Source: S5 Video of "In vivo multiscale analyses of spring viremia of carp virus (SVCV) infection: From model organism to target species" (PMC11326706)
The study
The authors build fluorescent and luminescent versions of a fish virus, SVCV, infect carp and zebrafish larvae by bath, and image the virus and the host's immune cells in living animals.

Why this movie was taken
It is one of two mock-infected controls, for comparison with two virus-infected larvae. A 3-day-old Tg(mpx:GFP) zebrafish larva, anaesthetised, received a crescent-shaped infrared laser wound in the trunk epidermis, just above the urogenital aperture. It was then bathed for 1 h in medium without virus, rinsed and mounted in side view for confocal imaging. Green: neutrophils (mpx:GFP). Red: the channel for the mCherry virus; no virus was given here, so red is not infection. The wound is not outlined. Recording began about 4 h after wounding; the printed clock counts from the start of the recording, 0 to 19.008 h (the text says 18 h, one image stack every 2 min). No scale is given.

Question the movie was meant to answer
How do neutrophils at and around a laser wound behave over the following hours in a larva without virus?

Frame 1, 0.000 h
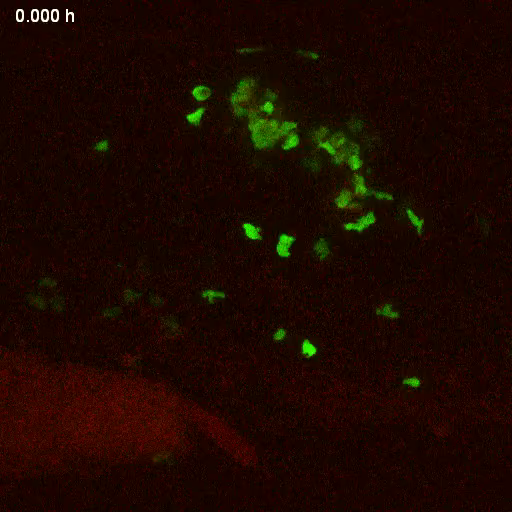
Neutrophils, the fast first responders of innate immunity, have already massed at what is probably the laser wound in this larva's trunk. They carry GFP under the myeloperoxidase (mpx) promoter, so each labelled body is a neutrophil or a packed group of them. In zebrafish larvae, wounded epidermis is known to release hydrogen peroxide, lipid mediators and chemokines. These draw neutrophils from the caudal haematopoietic tissue and nearby tissue, and over later hours the cells crawl away, are shed or die and are cleared.

About 4 h after wounding, twenty or more neutrophils form a curved band above the end of the yolk extension. The band plausibly follows the crescent cut, although the wound itself is unmarked. Within it, cells press into clumps whose borders merge, some dimmer and blurred, perhaps deeper or deteriorating. Around it, separate neutrophils are rounded, elongated or branched; the irregular shapes suggest crawling, but one frame cannot show direction. Recruitment is therefore well advanced, and its start was missed.

The broad signal in the yolk extension is probably autofluorescence, since no virus was given. The movie now tests whether, without virus, this cluster grows, persists or disperses, giving a baseline for infected larvae.

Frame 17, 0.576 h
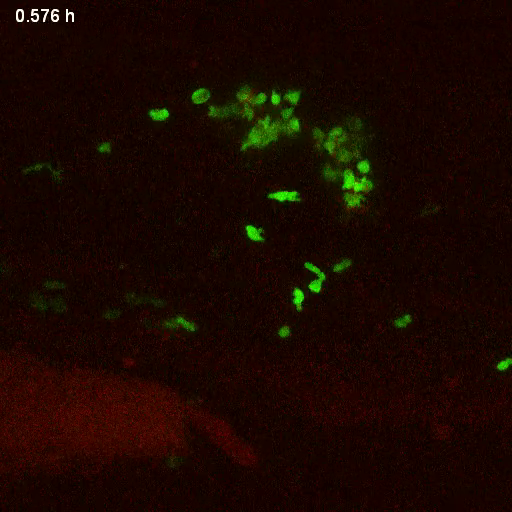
The neutrophils now look like two populations: a retained crowd along the probable wound and motile cells exchanging around it. Over about 35 minutes the curved band neither clearly grows nor disperses, but cells rearrange within it. At its tailward end, elongated cells give way to a tight knot of rounded, bright ones, perhaps because they have halted there under local wound signals.

Below the band, elongated neutrophils change shape and position within minutes, as expected of actin-driven crawling. One appears beneath the headward clump late in the interval, and another touches that clump's edge, but their identities are too uncertain to separate departure from arrival. At the headward flank, a neutrophil beside a rounded one appears to move headward, then pause. Another, ventral, travels tailward to the field's edge. These suggest some traffic away from the wound, whether reverse migration or undirected patrolling.

Meanwhile, one lobed cell below the band scarcely moves, so motility varies among nearby neutrophils.

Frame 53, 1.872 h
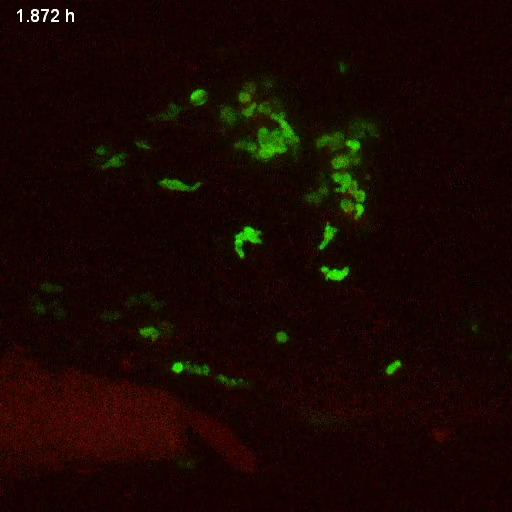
Neutrophils keep exchanging around a retained core. The wound crowd persists with no clear net growth or loss, so, about six hours after wounding, local signals probably still hold cells there. Early on, crawling neutrophils from the ventral side approach the tailward clump. One elongated cell touches its lower end and is then no longer separate, so it probably joined, although departures could offset such arrivals. That clump repeatedly reshapes from a compact knot to a longer string, weakening my suggestion that its rounded cells had halted.

The lobed neutrophil below the band holds its place for over an hour, then gains a curved arm. A crawling neutrophil seen just ventral to it has probably made contact, though the cell may have extended itself.

Near the yolk extension, an irregular neutrophil apparently rounds up and stays put. Farther tailward, several others appear and leave, consistent with traffic through the caudal haematopoietic tissue rather than directed recruitment alone.

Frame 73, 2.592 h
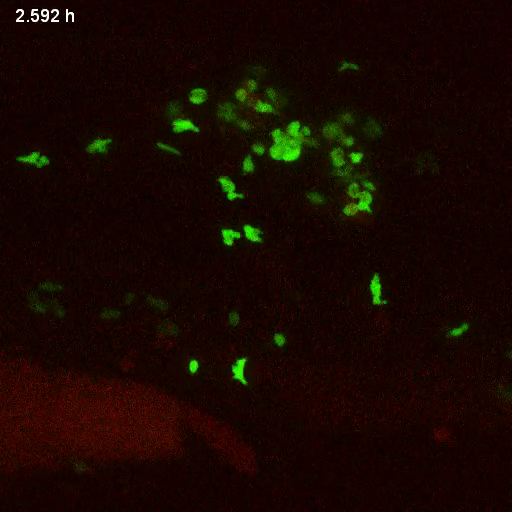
Neutrophils are now leaving the probable wound as well as gathering there, so the core's stable appearance hides two-way traffic. The clearest case is an elongated neutrophil at the tailward clump's outer edge: it crawls off just after 2.2 h and continues ventrally. Another, starting below that clump, probably heads ventrally to near the tip of the yolk extension. Both routes fit reverse migration toward the caudal haematopoietic tissue, known from other larvae, although random patrolling could look similar.

The remaining crowd reorganizes unevenly. Headward, an irregular mass draws into a compact knot of rounded cells, possibly held by neutrophil-neutrophil signals such as LTB4; the tailward string breaks into smaller groups.

The lobed cell's "arm" separates early as a mobile neutrophil, supporting contact over self-extension. The lobed cell stays put while other neutrophils touch it and move away, brief encounters that could be signalling or mere collisions.

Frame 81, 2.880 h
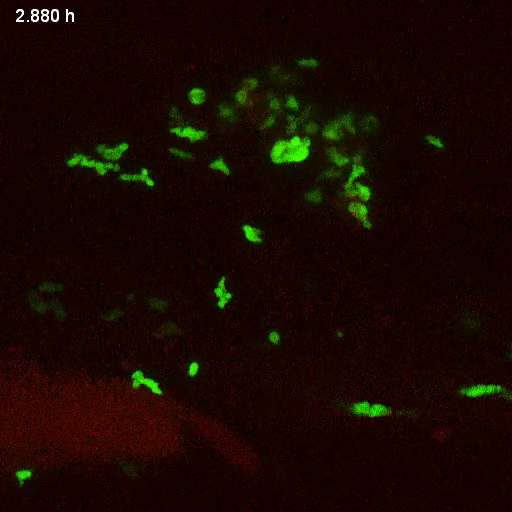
Circulating neutrophils probably keep adding a second, much faster traffic to the crawling. Broken trails appear for single time points along lines above and beyond the yolk extension, as they already did near 0.7, 1.9 and 2.1 to 2.4 h. This is expected if one or a few cells drift or roll through unlabelled vessels while successive depths are scanned. By the end, two elongated neutrophils lie along the tailward, ventral line, perhaps slowed in the caudal vein; flow direction is unclear.

The wound core still exchanges cells. The elongated neutrophil ventral to the tailward clump turns dorsally and joins it by about 2.74 h. It is the cell I described leaving, so that departure was a temporary excursion rather than committed reverse migration. Meanwhile, one neutrophil moves headward from near the compact knot, and the lobed cell's companion crawls ventrally while the lobed cell stays put.

At the headward flank, three neutrophils draw close from opposing directions, so no single attractant gradient dominates there. The knot itself persists and its cell borders blur, suggesting tighter packing.

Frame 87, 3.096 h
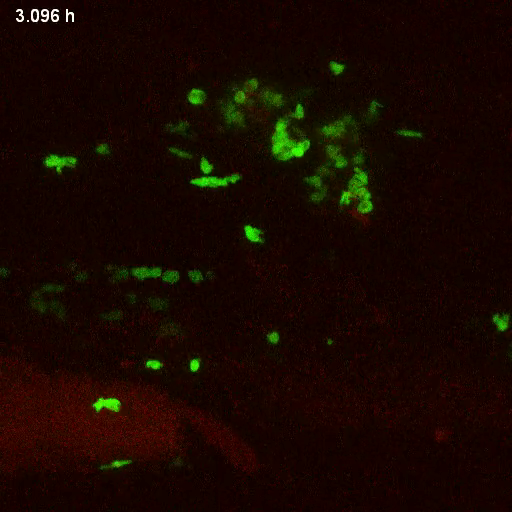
Contact between neutrophils is again often brief, and circulating cells add a separate, faster traffic. The lobed cell's former companion crawls ventrally, meets a rounded, stationary neutrophil above the yolk extension at about 3.02 h, then moves off headward within minutes. The lobed cell itself stays put. At the headward flank, the gathered neutrophils separate: one stays headward, while one or probably two crawl tailward toward the wound and reach a small neutrophil there. Their departure argues against lasting swarm formation at that spot.

The two elongated neutrophils in the tailward ventral line vanish within about 2 minutes, so they were more likely passing through than slowing in the caudal vein, as I had suggested. A row of bodies also appears above the yolk extension, close to the line of a similar row at 2.77 h, so one or a few cells were probably recorded repeatedly while moving through a vessel.

At the wound, the compact knot opens into a crescent, perhaps as its cells loosen, while the tailward clump repacks. The two foci now diverge: the headward one holds its extent, but the tailward clump covers about a third less area than at its largest, between 1 and 1.6 h. Net loss has probably begun there first.

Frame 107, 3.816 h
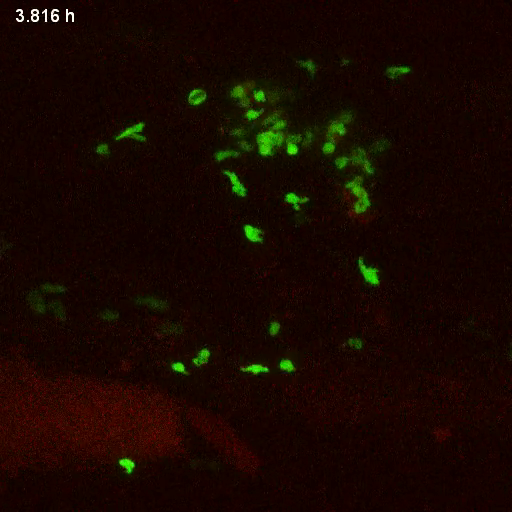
Neutrophils are now more clearly leaving the tailward clump, though the crowd still persists nearly eight hours after wounding. One cell seems to peel from the clump's lower end near 3.3 h, lingers beside its outer edge and touches it again around 3.6 h; by 3.816 h an elongated neutrophil lies well ventral, probably the same one departing. Another seems to peel off the clump's opposite side and continue headward. Reverse migration is plausible, but earlier excursions ended in return.

The headward knot re-closes, then fragments into smaller groups by the end, which suggests weakening contacts rather than death, as I see no fading debris. One bright, rounded cell holds its edge throughout, while the lobed cell also stays put.

Above the yolk extension, the companion that had gone headward returns and touches the long-rounded neutrophil near 3.6 h. Another neutrophil crawls ventrally from the wound's headward flank and arrives beside it by about 3.75 h. By 3.816 h the rounded cell is no longer at its post, so its arrest was probably reversible, perhaps through these contacts. Four cells now gather there. The earlier row vanished within minutes, supporting vessel transit.

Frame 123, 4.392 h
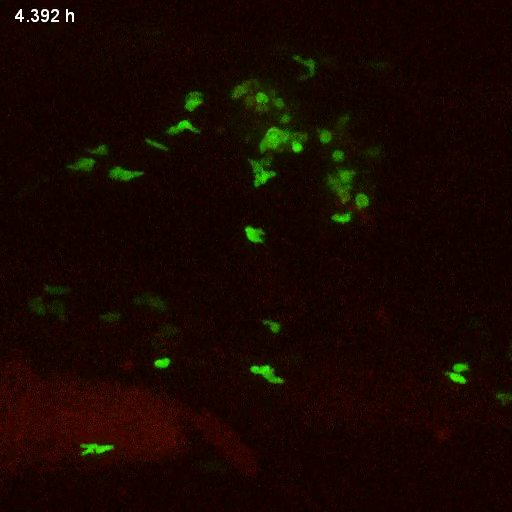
Departure from the wound now looks more convincing, and the crowd as a whole has begun to shrink: its labelled area falls by about a fifth over this interval, some eight hours after injury. The elongated neutrophil that left the tailward clump keeps crawling ventrally and tailward. A second cell appears beside it near 4.0 h, and from about 4.1 h both slow and stay together along the ventral tail. This is no short excursion and fits reverse migration toward the caudal haematopoietic tissue, although their final fate is unseen.

Beneath the band, two neutrophils meet end to end, then part within minutes; one probably continues headward. More elongated cells now occupy the headward flank, so outward traffic has at least two directions. Yet a branched group forms under the knot by the end, so exchange continues.

The headward knot tightens again into a rounded mass, weakening my reading of lasting fragmentation. Tailward, the remaining cells look sparser and rounder, and the clump covers little more than half its largest area, which continues the thinning begun near 3 h.

The four cells above the yolk extension briefly touch, then separate, while the lobed cell stays anchored. Below the extension, a neutrophil crawls headward and then probably reverses, more like patrolling than following a steady gradient.

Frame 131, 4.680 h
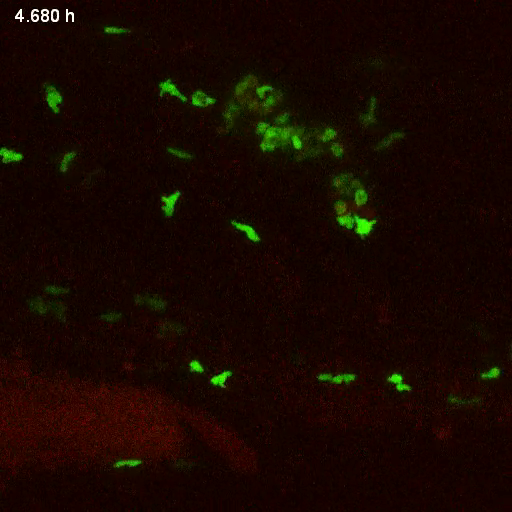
Neutrophils that had seemed settled are becoming mobile again, so arrest looks like a temporary state. The lobed cell below the band, anchored for hours, stretches into a polarised shape after about 4.57 h. It has barely moved, so a start to crawling is only probable. The rounded neutrophil above the yolk extension puts out a protrusion and creeps tailward, nearing one coming the other way.

The ventral pair separates: one partner moves slightly tailward and halts, while the other crawls steadily headward. This weakens my reading of them as committed reverse migrants. A neutrophil leaving the yolk extension tip heads tailward along the same line, so the route is used both ways, perhaps because tissue structure guides cells more than one attractant does.

At the headward flank, cells converge near 4.50 h, then scatter. From the tailward clump, a bright neutrophil pulls to the ventral edge, still in contact, leaving rounded cells around a gap. The knot persists, so the wound still retains a core.

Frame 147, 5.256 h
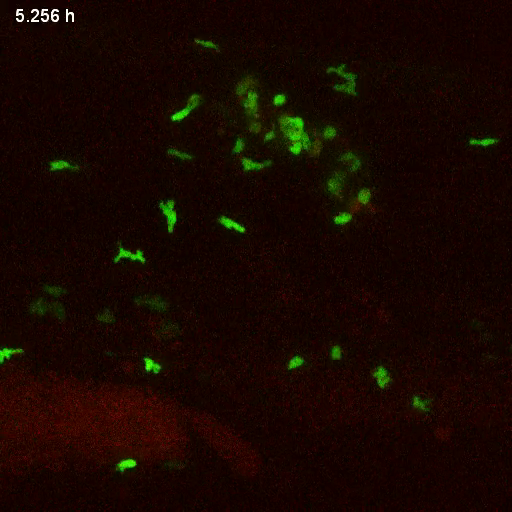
Recruitment and departure now run side by side, each with a clear example. One headward neutrophil crawls steadily tailward and reaches the ventral edge of the probable wound by about 5.15 h, so local signals probably still attract cells more than nine hours after injury. Meanwhile, a slender neutrophil near the band's tailward side moves away along an almost straight line. That directness fits reverse migration, perhaps guided by tissue structure such as muscle boundaries.

The bright cell at the tailward clump's edge briefly pulls outward, then probably rejoins by 4.97 h. The clump nonetheless looks sparser by the end, which supports local thinning, and the headward knot narrows as a middle group packs together.

The lobed cell does crawl, but only briefly: once stretched, it creeps headward by little more than a body length until about 5.0 h, then halts again, still elongated. Another neutrophil draws alongside during the crawl and leaves. Polarisation therefore released the cell for under half an hour rather than sending it away. Above the yolk extension, a neutrophil travels headward to the field's edge and another follows, away from the tail.

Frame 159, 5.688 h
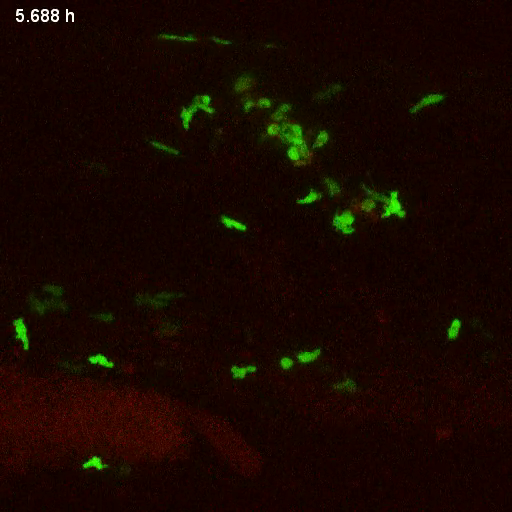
Neutrophils re-enter the tailward clump, so its thinning pauses: the clump holds steady at under half its largest area. Two crawling cells meet under the headward side of the band near 5.40 h, then head tailward in file. The first probably joins the clump's lower edge by about 5.62 h, and the second is close behind. Their shared, persistent heading suggests attraction to the wound, or to neutrophils already there, though a common tissue path could also guide them. A bright, branched neutrophil holds the opposite edge from about 5.54 h.

Loss continues too: the straight-moving neutrophil leaves the field tailward, and another moves dorsally and tailward from near the band after 5.54 h. Near 5.58 h a faint trail ending in a bright neutrophil runs from below the tailward clump to the ventral tail at a single time point, as expected of a cell carried along a dorsoventral vessel, though whether it came from the wound is unseen. Another crawls ventrally from the headward flank and reaches a neutrophil above the yolk extension.

Along the ventral tail, one neutrophil travels headward past a rounded, nearly stationary one, and a dimmer cell moves the same way. Neighbours thus differ in motility within the same tissue. The knot's core and the anchored, formerly lobed cell persist.

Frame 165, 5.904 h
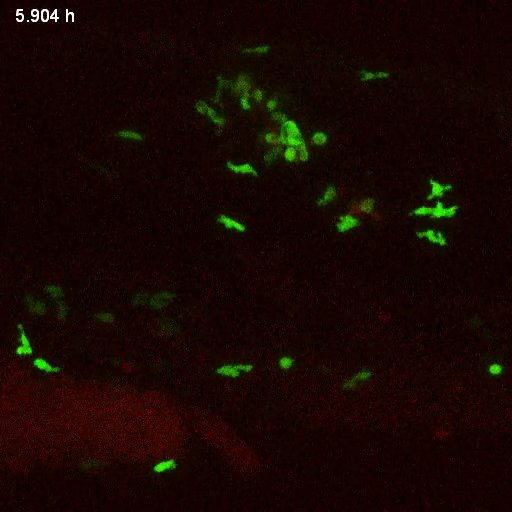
Neutrophils now leave the probable wound side by side, the most conspicuous exit from the tailward clump so far. The bright, branched body at its outer edge moves off tailward, grows as the ventral mass shrinks near 5.76 h, then resolves into at least three elongated cells abreast by 5.904 h. The clump's own area falls by about a quarter. Some of that ventral mass probably joined them, so the recent arrivals may have passed through rather than stayed. Such shared departure suggests a common cue or tissue path, perhaps fading retention; whether it is lasting reverse migration is unknown.

The second tailward crawler I expected to join instead turns and heads back headward. A dimmer neutrophil also leaves dorsally and tailward. Recruitment has not stopped: a neutrophil from the dorsal line apparently turns ventrally and reaches the band's headward end.

Far tailward, a crawling neutrophil rounds up and nearly halts, while one below the yolk extension travels tailward. The rounded core and the anchored, formerly lobed cell remain, so retention is cell-specific.

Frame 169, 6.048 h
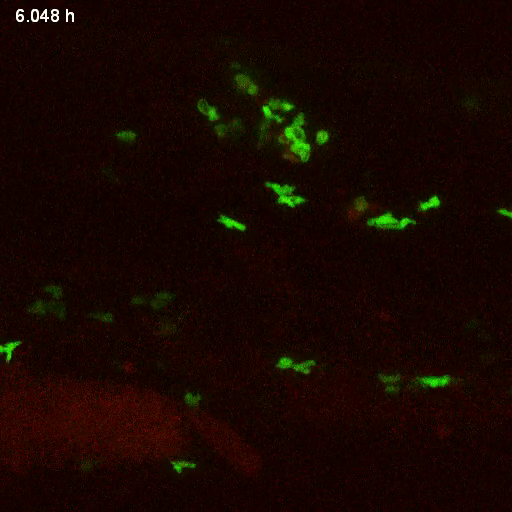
The departing group does not stay together, so I overread it as a collective exit. Its middle neutrophil stretches out and crawls tailward until it is almost out of the field. The dorsal one lingers, and the ventral one turns back, probably touching a bright neutrophil that is leaving the tailward clump. One cell thus persists away from the wound while a neighbour reverses, which points to individual responses or contact with other neutrophils rather than a single shared cue.

Beneath the band, one neutrophil crawls headward, meets another probably coming tailward, and the pair settles side by side. Above the yolk extension, a crawling neutrophil reaches the stationary rounded one and apparently passes it within about 6 minutes, so contact alone does not mobilise the resting cell.

Far tailward, the rounded neutrophil vanishes within 2 minutes as a similar one appears briefly farther headward. It may have detached into the headward-flowing caudal vein, though these could be different cells. The knot loosens but its core remains, as does the anchored, formerly lobed cell.

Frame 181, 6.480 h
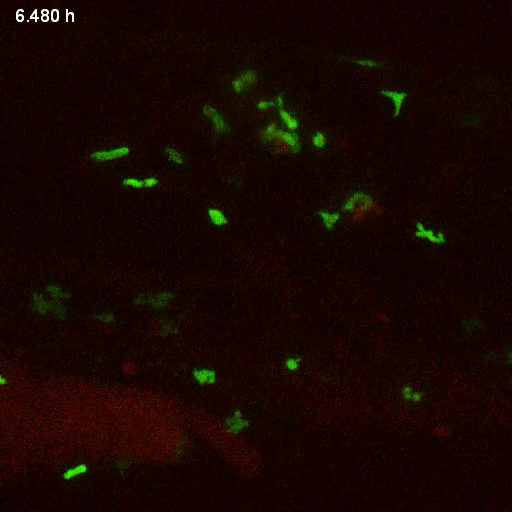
The probable wound now holds visibly fewer neutrophils, about 10.5 h after injury: the crowd covers some 40% of its largest area, and what remains gathers at two foci. The headward focus, which had held its ground, now gives way: the knot closes into a ring near 6.26 h, then loosens into a smaller, dimmer group, losing about two fifths of its area since 6.1 h, while its rounded neighbour stays put. The tailward clump is down to one or two cells, one arched around a patch of mCherry-channel signal; a similar patch lies under the knot. With no virus given, these may be autofluorescent damaged tissue that neutrophils are contacting or engulfing. The tailward patch has underlain the clump since the start.

Exit goes several ways. One neutrophil leaves the tailward clump dorsally after about 6.3 h, and another leaves the headward end as a dimmer one comes in. Near 6.37 h a single-time-point trail runs down the same dorsoventral line as at 5.58 h, supporting a vessel there. The pair I described as settled beneath the band soon parts: one crawls steadily headward past the anchored cell, the other probably rejoins the tailward clump. A straggler from the departing group apparently returns to touch that clump, then leaves within minutes, so attraction persists but retention looks weak. The anchored cell creeps again, by about one diameter, and shortens.

Above the yolk extension, a neutrophil crosses the resting rounded cell headward without mobilising it.

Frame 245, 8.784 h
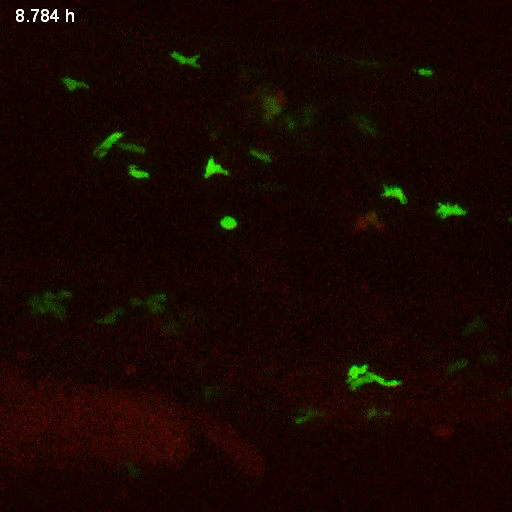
The probable wound has largely shifted from retaining neutrophils to releasing them, nearly 13 h after injury, with little more than a tenth of its largest crowd area left. The headward knot thins stepwise to a few dim, blurred bodies, which could be deeper or dying cells, or damaged tissue itself. The tailward clump disappears. Its autofluorescent patch hardly moves, still visited by neutrophils near 7.2, 7.7 and 8.0 h but bare by 8.4 h. This supports damaged tissue that no longer holds cells; engulfment, if any, has not removed it.

Many neutrophils remain bright and crawling nearby, and I see no breaking-up cells, so dispersal probably explains more of the loss than death. Yet the surrounding tissue does not gain what the wound loses, so leavers must quit the imaged volume, or some die unseen. Near 7.6 h several line up from the tailward focus toward the ventral tail, suggesting a shared tissue path, though individuals cannot be followed throughout.

The anchored, formerly lobed cell rounds up by 6.9 h and stays smooth and bright, more like deep quiescence than dying. The resting neutrophil above the yolk extension, unmoved by a touch near 7.2 h, creeps headward from about 7.6 h. Another reaches it near 8.03 h, and within minutes only one elongated crawling cell remains. It was thus already mobilising before that last contact.

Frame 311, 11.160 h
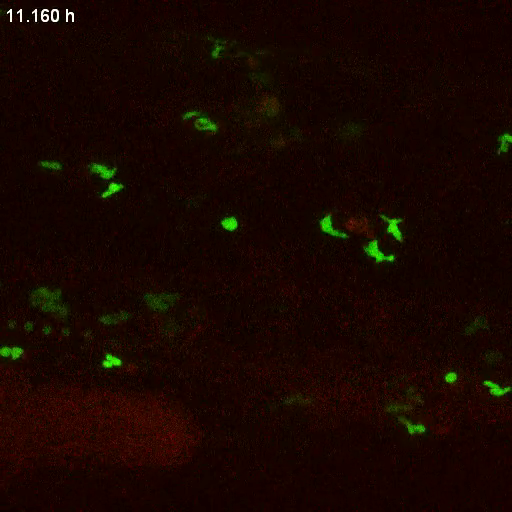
Neutrophils still respond to the damaged focus about 15 h after injury, but as visitors rather than a lasting crowd. One bright neutrophil comes up beside the tailward autofluorescent patch near 9.4 h and moves on, then the patch is bare until about 10.9 h. Three polarised cells then arrive together from the tailward side, touch it by 11.12 h and surround it at 11.16 h, so I was too quick to say the patch no longer holds cells. Debris or a renewed local signal may draw them, perhaps amplified by the first arrival; whether they stay is open.

The headward remnant dims further. Around 10.1 h the patch flattens while the autofluorescent strip behind the yolk extension fades, so a slight roll or depth shift may contribute. Beside the remnant sits a neutrophil with a hollow centre. A hollow cell has been at this flank since at least 5.8 h, crawled headward near 8 h and was back by 9.3 h, keeping its cavity while changing shape. That persistence favours a phagocytic vacuole over a passing curl, although its contents are unlabelled.

Elsewhere, neutrophils keep turning over along the ventral tail and above the yolk extension, where a fresh row of small, evenly spaced bodies again suggests vessel transit. The anchored cell remains rounded, bright and immobile, which supports quiescence.

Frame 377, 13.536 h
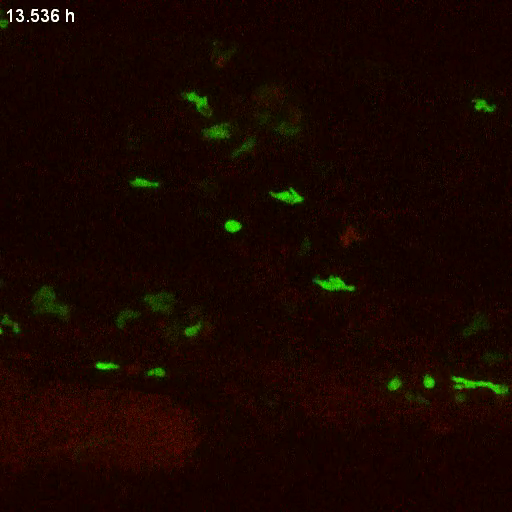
The tailward damaged focus still fails to hold neutrophils, about 17.5 h after injury. The three cells around its autofluorescent patch did not become a lasting crowd: contacts dwindle to single cells and end by about 11.7 h. Crawling neutrophils pass close near 12.4 h, and one or more touch it repeatedly from 13.03 to 13.32 h before it is bare again. Any signal left there is probably weak or intermittent, and the patch persists uncleared. It has nevertheless slid headward and ventrally by about a cell diameter since 11.3 h while the anchored cell hardly moved, perhaps because the healing skin shifts or because a slow, unlabelled phagocyte holds it.

The headward focus shows possible debris handling. From about 11.95 h, a dim, slender body has an mCherry-channel spot at one end, and both shift position together through 13.54 h. This could be a neutrophil carrying engulfed autofluorescent material, or a macrophage that has eaten neutrophil GFP. The hollow neutrophil nearby stays recognisable to the end, its ring trailing behind a crawling front, which further favours a vacuole over a curl. By the end, several cells with clearer outlines lie around this remnant, perhaps a modest return.

The anchored cell stays rounded, and a rounded neutrophil also lingers along the ventral tail while elongated ones pass, so resting and patrolling states coexist.

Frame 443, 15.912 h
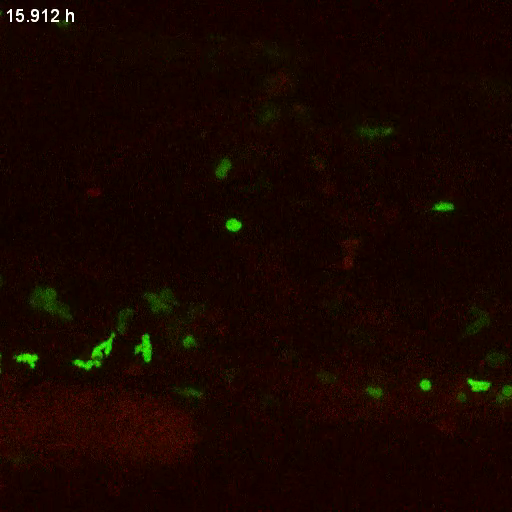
Neutrophils make one last brief gathering at the headward focus and then mostly leave it, so retention there stays weak nearly 20 h after injury. Several crawling cells, the hollow one among them, surround the remnant until about 14.3 h, then most are gone by 14.72 h. One dimmer neutrophil settles beside the anchored cell and remains compact, a second arrest within the former wound crowd. Another halts tailward from about 14.2 h, while the anchored cell stays rounded.

The tailward autofluorescent patch has a neutrophil at its ventral side near 13.9 h, then no clear contact. Around 14.2 to 14.6 h it changes from a branched to a rod shape just as several other autofluorescent spots come into view, so a shift in the imaged depth is likely and some dim cells may be missed after it.

Active cells now concentrate above the yolk extension: several branched neutrophils lie close together by 15.9 h, probably including recirculating cells, although their origins cannot be traced. Dim, broad bodies nearby barely move, so they may be deeper resting cells or autofluorescent tissue. Along the ventral tail, two rounded neutrophils persist with little movement.

The spot on the slender body near the headward focus fades after about 14.7 h. The spot that appears farther headward is a separate object, because both are visible between about 14.3 and 14.6 h, so no transport of debris away from the wound is seen.

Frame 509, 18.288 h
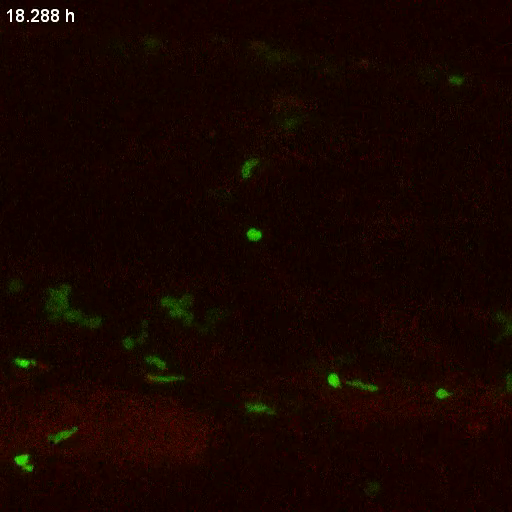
Neutrophils have almost fully vacated the probable wound some 22 h after injury, while crawling cells keep circulating around it. The knot of crawlers above the yolk extension disperses within about 24 minutes, with at least one cell probably heading tailward, so that gathering was transient. Arrest proves reversible again: the tailward halted neutrophil becomes more irregular after 17.5 h, crawls tailward and is gone by 18.29 h. The anchored cell and its neighbour stay put; their slight tailward displacement matches drift or growth of the whole tissue.

The tailward autofluorescent patch fades from view by about 17.1 h with no neutrophil contact seen. Small autofluorescent spots near the wound fade with it while broader structures brighten, so a shift in the imaged depth explains this better than clearance by macrophages or epidermal shedding.

Above the yolk extension, a slender neutrophil now overlaps an autofluorescent spot that has stayed fixed there, which suggests contact rather than carried cargo. Along the ventral tail, one rounded cell persists while the other leaves its post or is replaced by passing cells.

